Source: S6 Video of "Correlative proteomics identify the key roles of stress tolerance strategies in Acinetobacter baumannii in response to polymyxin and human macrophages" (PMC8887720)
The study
The authors use proteomics to examine how the multidrug-resistant A. baumannii isolate AB5075 and macrophage-like THP-1 cells respond to each other and to the antibiotic polymyxin B, then test AB5075 transposon mutants with polymyxin B.

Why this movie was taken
It is one of six time-lapse movies (wild type or spoT mutant, each with 0, 0.25 or 0.5 mg/L polymyxin B). This one shows the spoT transposon mutant in 0.5 mg/L (2×MIC). spoT encodes an enzyme that makes and breaks down (p)ppGpp, the stringent-response signal. Only bacteria are filmed, with no macrophages, in RPMI medium with 10% heat-inactivated serum in a channel slide at 37°C. No fluorescent marker is mentioned; the images are greyscale. One field, Leica DMi8 inverted microscope, 20× magnification; images every 10 min for 24 h, played at 7 frames per second; the file contains repeated frames. No clock, label or scale bar is visible in the first and last frames.

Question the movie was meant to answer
How do the number and size of spoT-mutant bacteria behave over 24 h in this concentration of polymyxin B?

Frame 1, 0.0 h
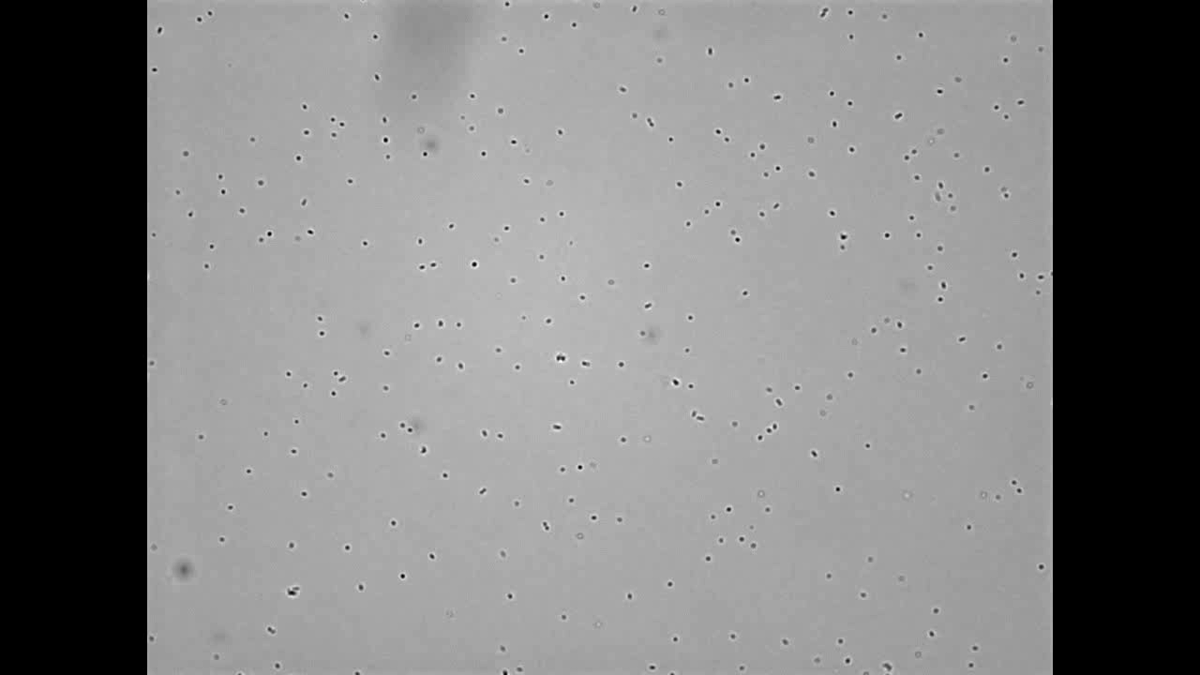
These are single cells of *Acinetobacter baumannii*, a Gram-negative coccobacillus that in rich medium shortens toward a sphere when resting, then elongates and divides by pinching in two. Its outer membrane carries lipooligosaccharide, whose negatively charged lipid A is held together by Mg²⁺ and Ca²⁺. In work on Gram-negatives generally, polymyxin B binds lipid A, displaces those ions and goes on to permeabilise the inner membrane. These mutants have a disrupted spoT. In *A. baumannii* SpoT only breaks down (p)ppGpp, the signal that trades growth and ribosome synthesis for survival, while RelA makes it (PMC9974481), and polymyxin B raises ppGpp (PMC12742793). A disabling insertion should therefore leave too much. But a clean spoT deletion could not be obtained in AB5075 (PMC12742793), so these cells may keep some function or have adapted. The experiment asks whether they die, stall, enlarge or regrow at twice the MIC.

At the start the population is sparse and dispersed: nearly three hundred compact cells lie mostly alone, with no microcolonies. Some are short rods or touching pairs, probably cells recently divided or about to divide, though chance contact could also pair them. None is filamentous. Paler, ringed cells probably lie above or below the focal plane, still settling, so paleness cannot be read as lysis. Without a viability dye, dark, intact-looking cells could be alive or already killed; only later growth would show survival.

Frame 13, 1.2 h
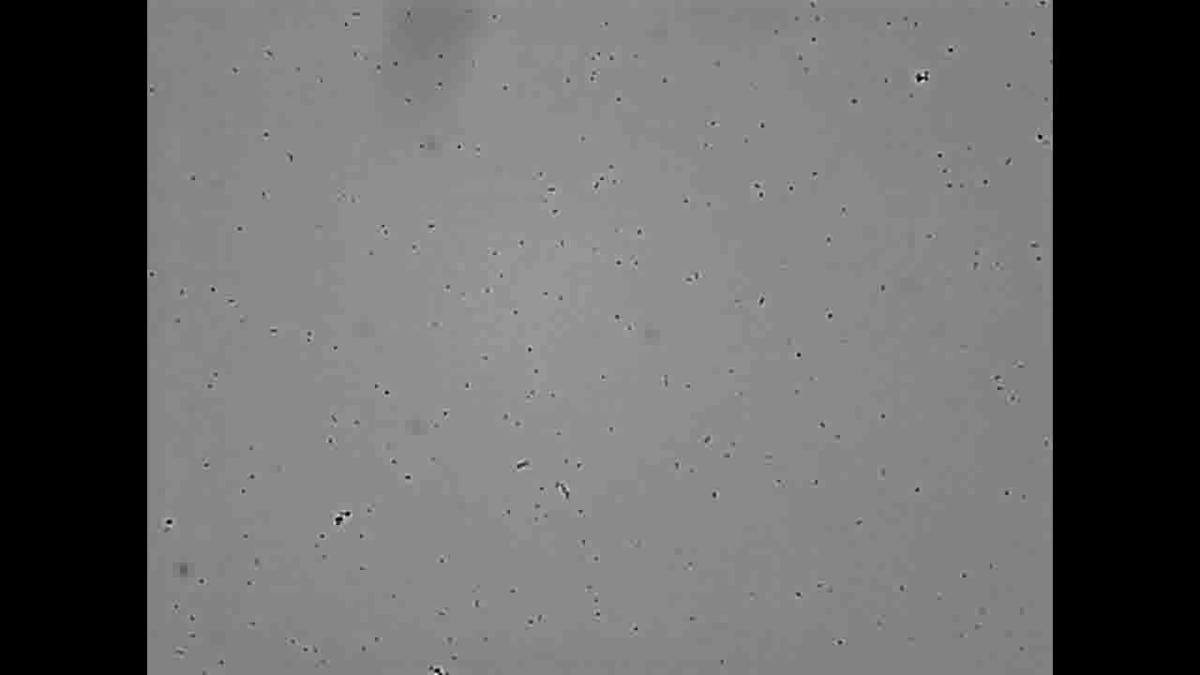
The mutants have not multiplied appreciably in the first 1.2 h: the field still holds about three hundred mostly single, compact cells. Simple lag after transfer is an unlikely reason, because in the companion film without drug the same mutant multiplies about two-and-a-half-fold in this time. Growth arrest by polymyxin, or killing without lysis, fits better; losses could also be masking some division. Nothing points to mass lysis, which should have thinned the population.

The cells are not anchored. Their arrangement is new at every time point, so individuals cannot be followed, and cells entering or leaving the field affect the count. *Acinetobacter* lacks flagella, so passive drift in the liquid is more likely than swimming, though a stage shift is possible. The pale, ringed cells have become scarcer, supporting the idea that they were settling.

A few compact clumps of several cells now appear. They may be daughters that stayed attached, or cells sticking after collision, perhaps helped by serum proteins or polymyxin neutralising surface charge. The cells' smaller, fainter look coincides with heavier image compression, so it is not evidence of shrinkage.

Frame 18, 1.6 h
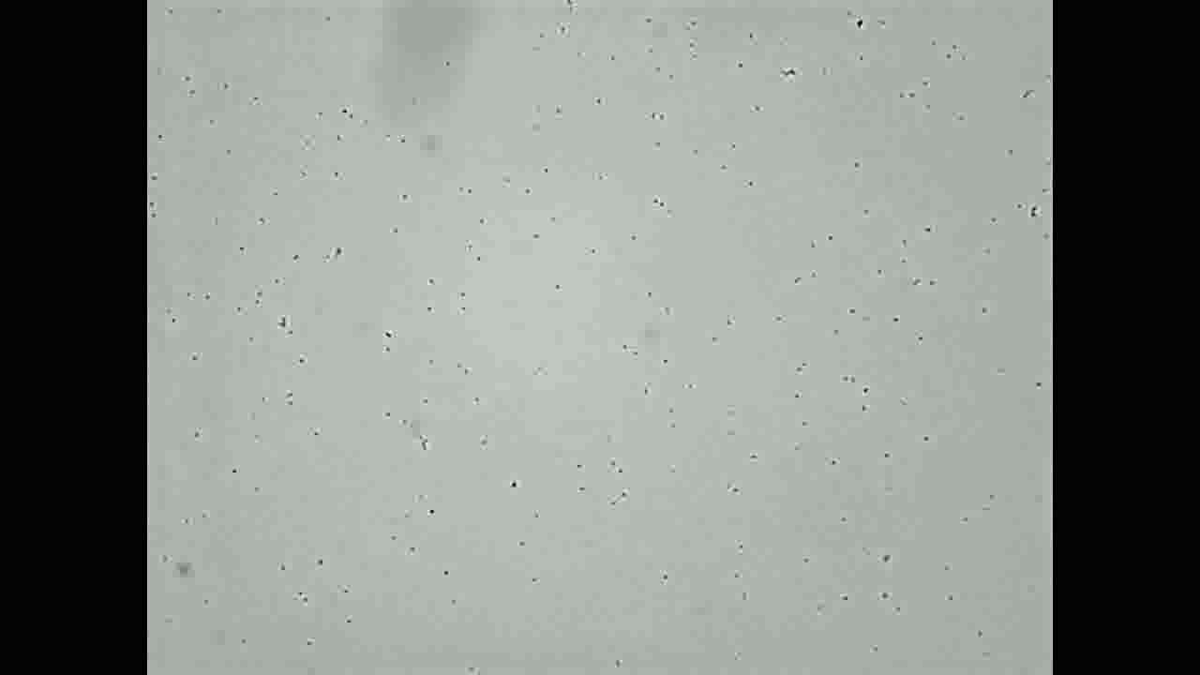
The spoT mutants still show no net growth 1.6 h into filming. Without drug, the same mutant in the companion film has by now multiplied about fivefold, so these cells are being held back by the polymyxin rather than by a slow start. The field holds about as many cells as before, nearly all single and compact, with no filaments. Filaments would have suggested that cells kept elongating while division was blocked. Polymyxin-induced stasis, death without lysis, or division balanced by loss all remain possible. Small changes in number are not evidence of lysis, because cells drift in and out and the brighter background hides faint ones.

The larger clumps have not built up: the conspicuous ones seen at 1.2 h have gone, leaving a few small groups. Clumps probably drift through like single cells, so their earlier appearance need not mean that aggregation was progressing or that daughters were staying together.

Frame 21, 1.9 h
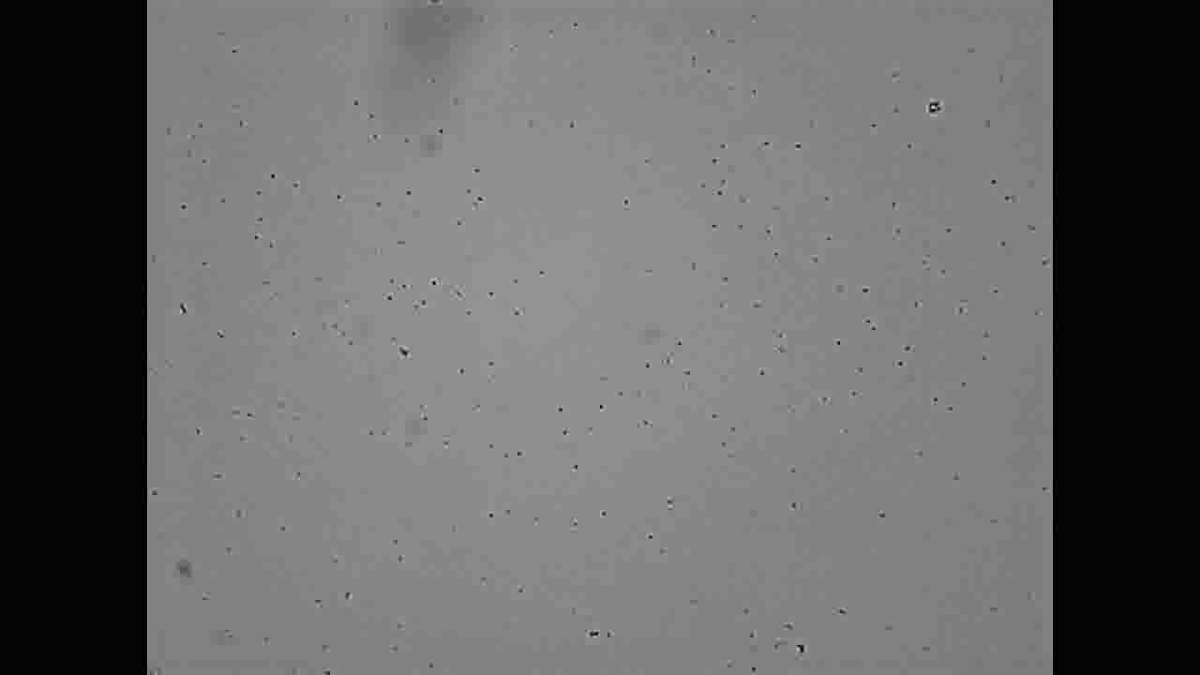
The spoT mutants have neither multiplied nor visibly disappeared by 1.9 h: about as many cells as at 1.6 h remain scattered through the field, nearly all single and compact, with a few close pairs. There is no progressive loss, which weakens the case for widespread lysis. Stasis, killing that leaves the cell body intact, and division balanced by loss still cannot be told apart. In other work polymyxins often kill within an hour or so, and permeabilised cells can keep their outline because the peptidoglycan wall remains.

The serum was heat-inactivated, so complement should not be helping to lyse them, while serum proteins probably bind some polymyxin and lower the free dose.

Cells are again rearranged, so most remain unattached. One compact clump of a few cells has come into view, but since clumps drift too, it does not show growth or progressive aggregation. The darker-looking cells reflect changed illumination, not thickening.

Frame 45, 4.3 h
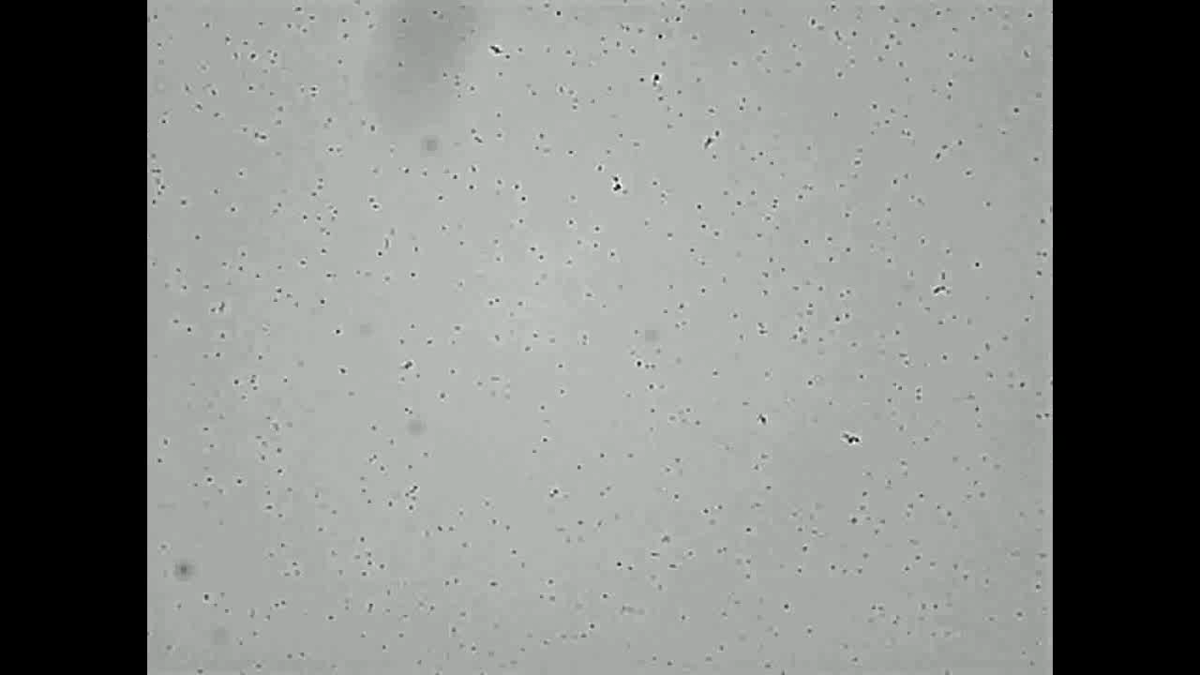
The spoT mutants have become about two and a half times as dense as at 1.9 h, despite polymyxin at twice the MIC. The field now holds about seven hundred cells; the rise is under way by about 2.4 to 2.8 h and levels off near 4.1 h. It is shared by every part of the field, so this is not one dense patch drifting in. Division is a plausible cause, but cells too far above the floor to be seen could still have been settling, and drift could have brought others, so growth is not proven. If cells did divide, complete killing is ruled out, and the early plateau was temporary stasis or growth of survivors masked by dead cells.

A net gain of little more than one doubling in 2.4 h is slow: without drug the same mutant in the companion film grows about eightfold in its first 1.9 h. Most cells may divide slowly, or a minority fast among inert ones. Survivors may face less free drug, as serum and dead cells bind it, or may carry modified lipid A, as known in resistant *A. baumannii*; the movie cannot tell.

Most cells are still single and compact, without filaments. Most irregular clumps remain small and mobile, but one dark group of two or three cells keeps its place from about 4.0 to 4.3 h, the first sign of anchoring.

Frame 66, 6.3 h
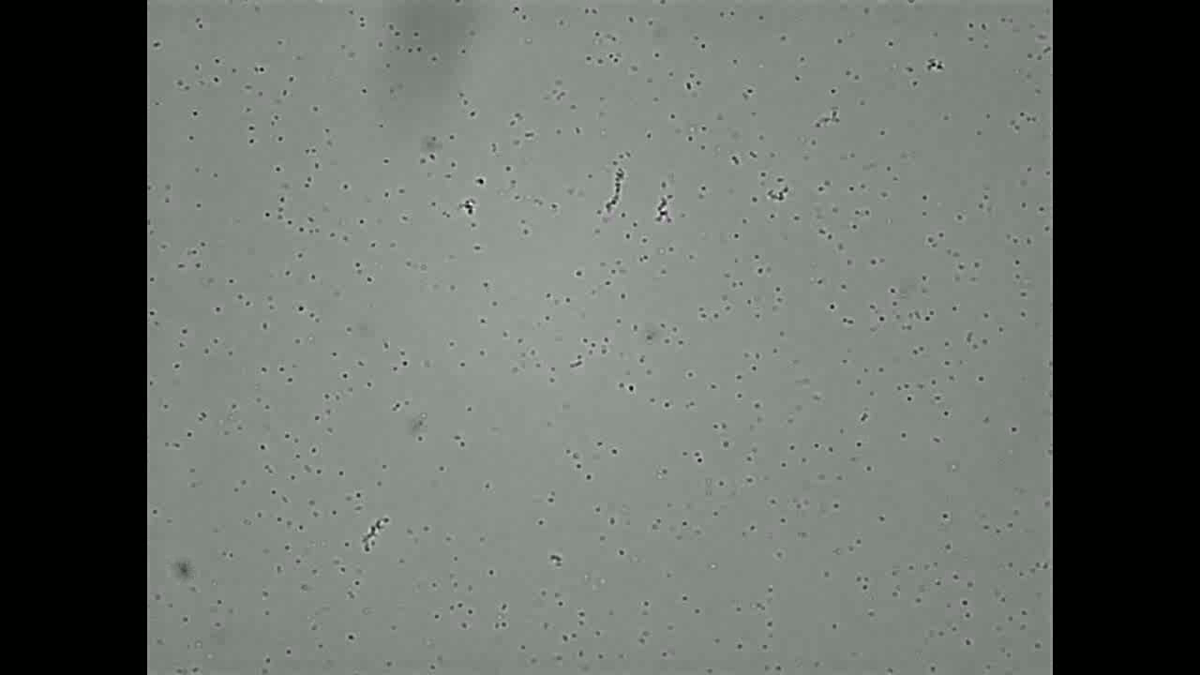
Anchoring among the mutants now builds by capture, while the single-cell population grows little. The small dark group that has held its place since about 4.0 h acquires a chain of roughly ten cells between 4.5 and 4.7 h, too abruptly for division, so the chain probably drifted in and stuck. It lies sideways at first, swings round within about ten minutes as if tethered at that end, then holds its place to 6.3 h. Two small clumps nearby stay put from about 5.2 to 5.6 h onward; others still drift through.

The beaded outline suggests separate cells adhering, or daughters failing to part, rather than one undivided filament. The tethered chain hardly lengthens in over an hour, so its cells are dividing slowly, if at all, or shedding daughters. *A. baumannii* can attach by pili and matrix, but serum proteins or dead-cell debris could also glue these cells.

The total count is similar to 4.3 h or only slightly higher, so the earlier gain has not continued as rapid exponential growth. Single cells remain compact. Slow division, or growth offset by death or drift, fits equally well.

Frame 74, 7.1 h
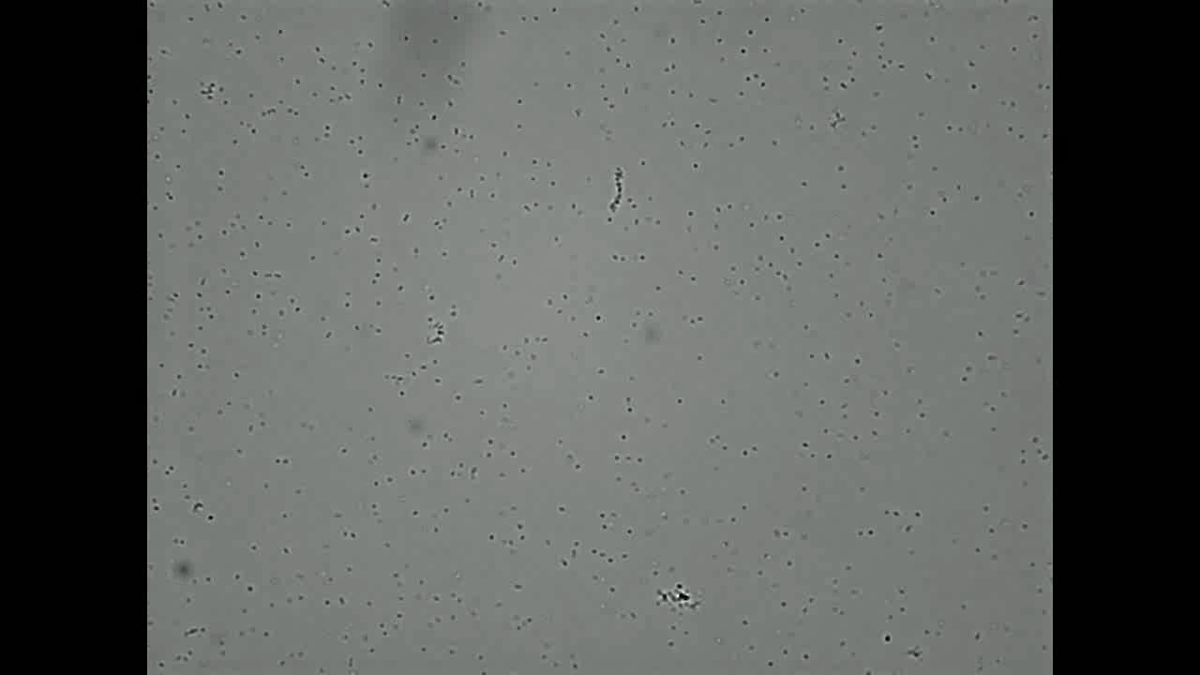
Adhesion among the spoT mutants is reversible, and their clumps grow partly by catching other cells. The clump beside the tethered chain enlarges between 6.4 and 6.6 h, too abruptly for division alone, so drifting cells or a small aggregate probably stuck to it. It holds until 6.8 h, then leaves its site by 7.0 h. A similar clump appears farther off at 7.0 h and farther still, in the same direction, at 7.1 h. This is probably the detached clump carried by liquid, though the gaps prevent certain tracking. Added bulk may have increased drag on a few weak contacts; no dispersal signal need be involved.

The chain and another small clump remain in place. The chain has not lengthened, so its cells show no net growth, whether dormant, dead or shedding daughters.

The free population remains similar in number and mostly single and compact, without filaments. The slowdown after 4.3 h therefore persists, with slow division, or growth balanced by death or drift, still possible.

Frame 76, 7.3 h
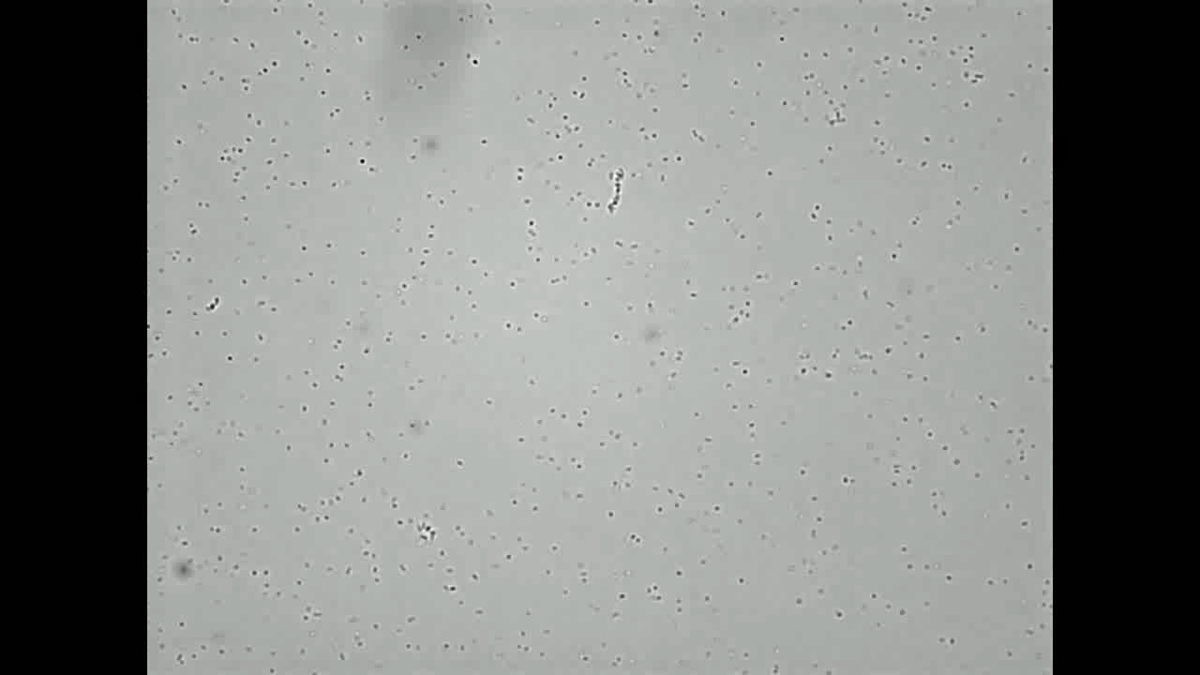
The spoT mutants show no clear net growth in this short interval; what changes is which cells and clumps occupy the field. The large clump that had probably broken loose near the tethered chain is no longer visible, consistent with its having drifted out of view. A smaller clump appears well away from the chain. It could be one seen at 7.1 h, carried in roughly the same direction, but the gap is too long to be sure.

The chain and the small clump fixed near it stay put while the free cells around them are rearranged, so their attachment withstands the drift that moves unattached cells. The chain is no longer, though its upper end looks a little broader, perhaps because a cell has stuck there or the end has shifted.

Free cells remain compact, some in close pairs or a short row. These may be unseparated daughters, but chance contact is equally possible, and local crowding is not proof of division.

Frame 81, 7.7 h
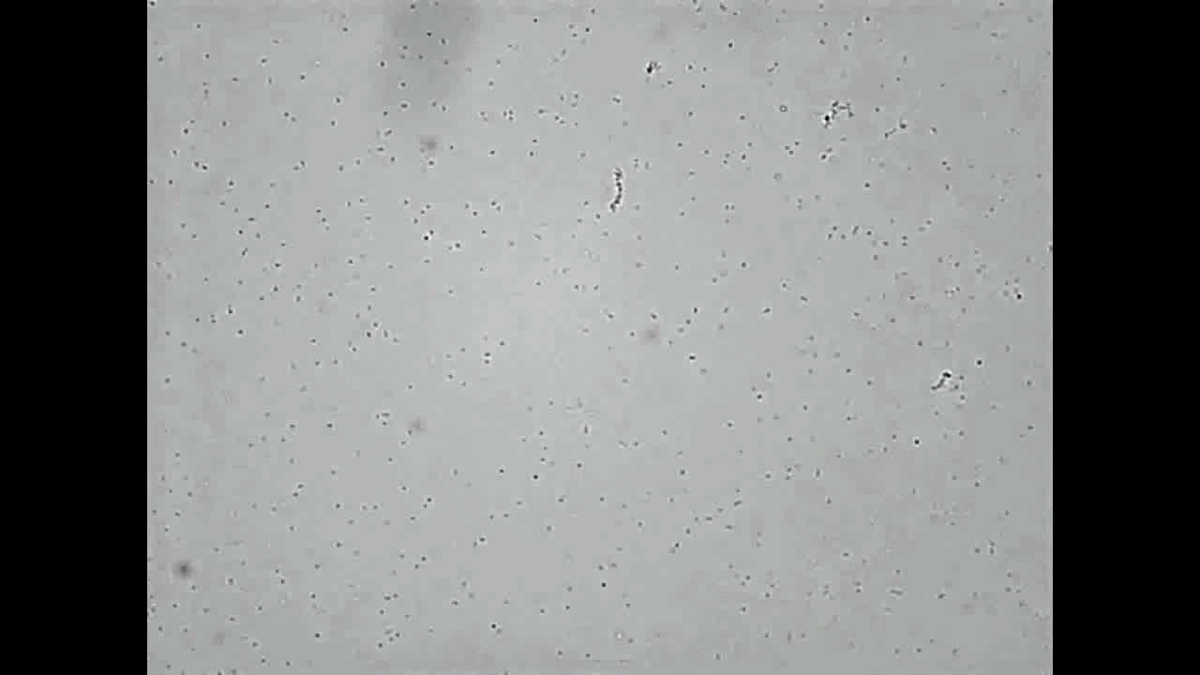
The spoT mutants are still recruiting free cells into anchored groups faster than any visible growth. The small clump fixed near the tethered chain gains a branched row of cells and a dark body at one edge between 7.4 and 7.5 h, then keeps both to 7.7 h. That jump is too abrupt for division, so a drifting aggregate or several cells probably stuck to it. The dark body may be stacked cells or trapped debris.

A second clump appears farther along at each distinct time point from 7.5 to 7.7 h, with similar steps in one direction while its shape turns. This is probably one aggregate carried by steady liquid flow, which would keep bringing new material past attached cells.

The chain holds its place and length, flexing slightly. Its upper end is narrow again, so the broadening at 7.3 h was not lasting growth. Free cells are no more numerous, perhaps slightly fewer, and remain compact; drift and fainter contrast make a small loss uninterpretable.

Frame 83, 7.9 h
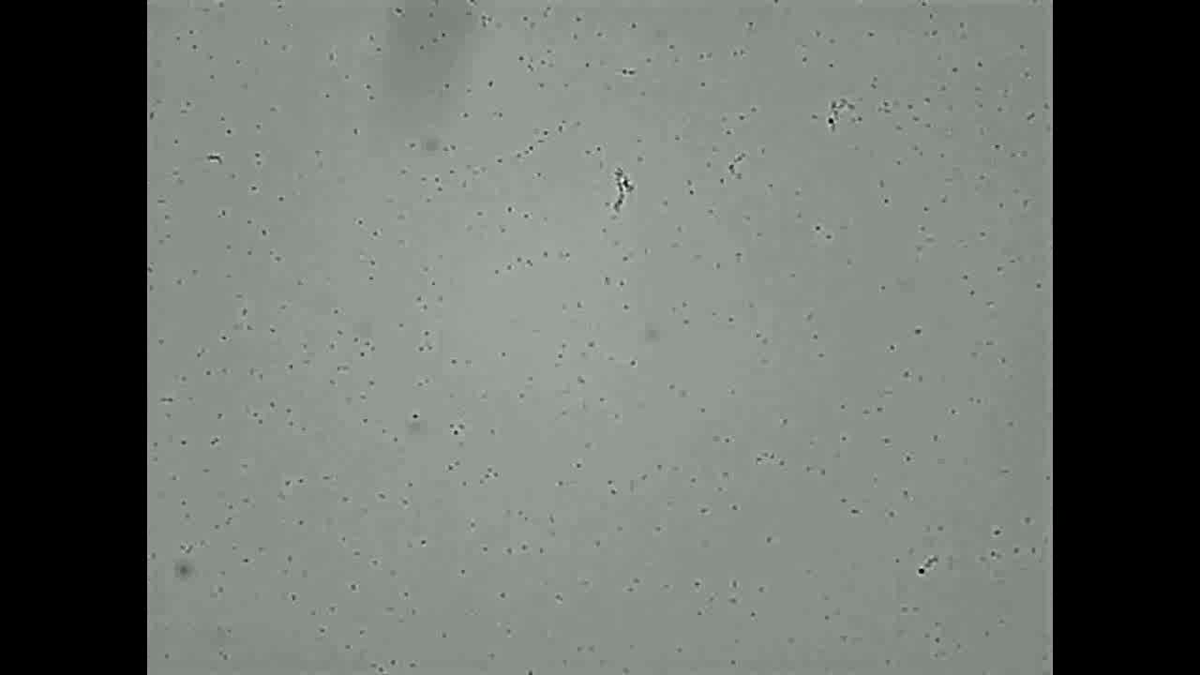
The tethered chain of spoT mutants now grows too, by capturing cells rather than by dividing. A dark, branched mass appears against its upper flank in a single step to 7.9 h, far faster than its cells could divide. A small clump that lay a short distance above the chain at 7.7 h is no longer there, so it was probably carried down and caught. Another clump lower in the field seems to have shifted in roughly the same direction, which fits shared flow, though the gap prevents firm tracking. The cells probably stick through pili, matrix, serum protein or debris, and such capture needs no living cells, so a growing cluster is not evidence of survival.

The other fixed clump keeps its branched row and dark body, so that capture has lasted. Free cells are rearranged but similar in number, mostly compact and without filaments, so net growth remains slow or balanced by loss.

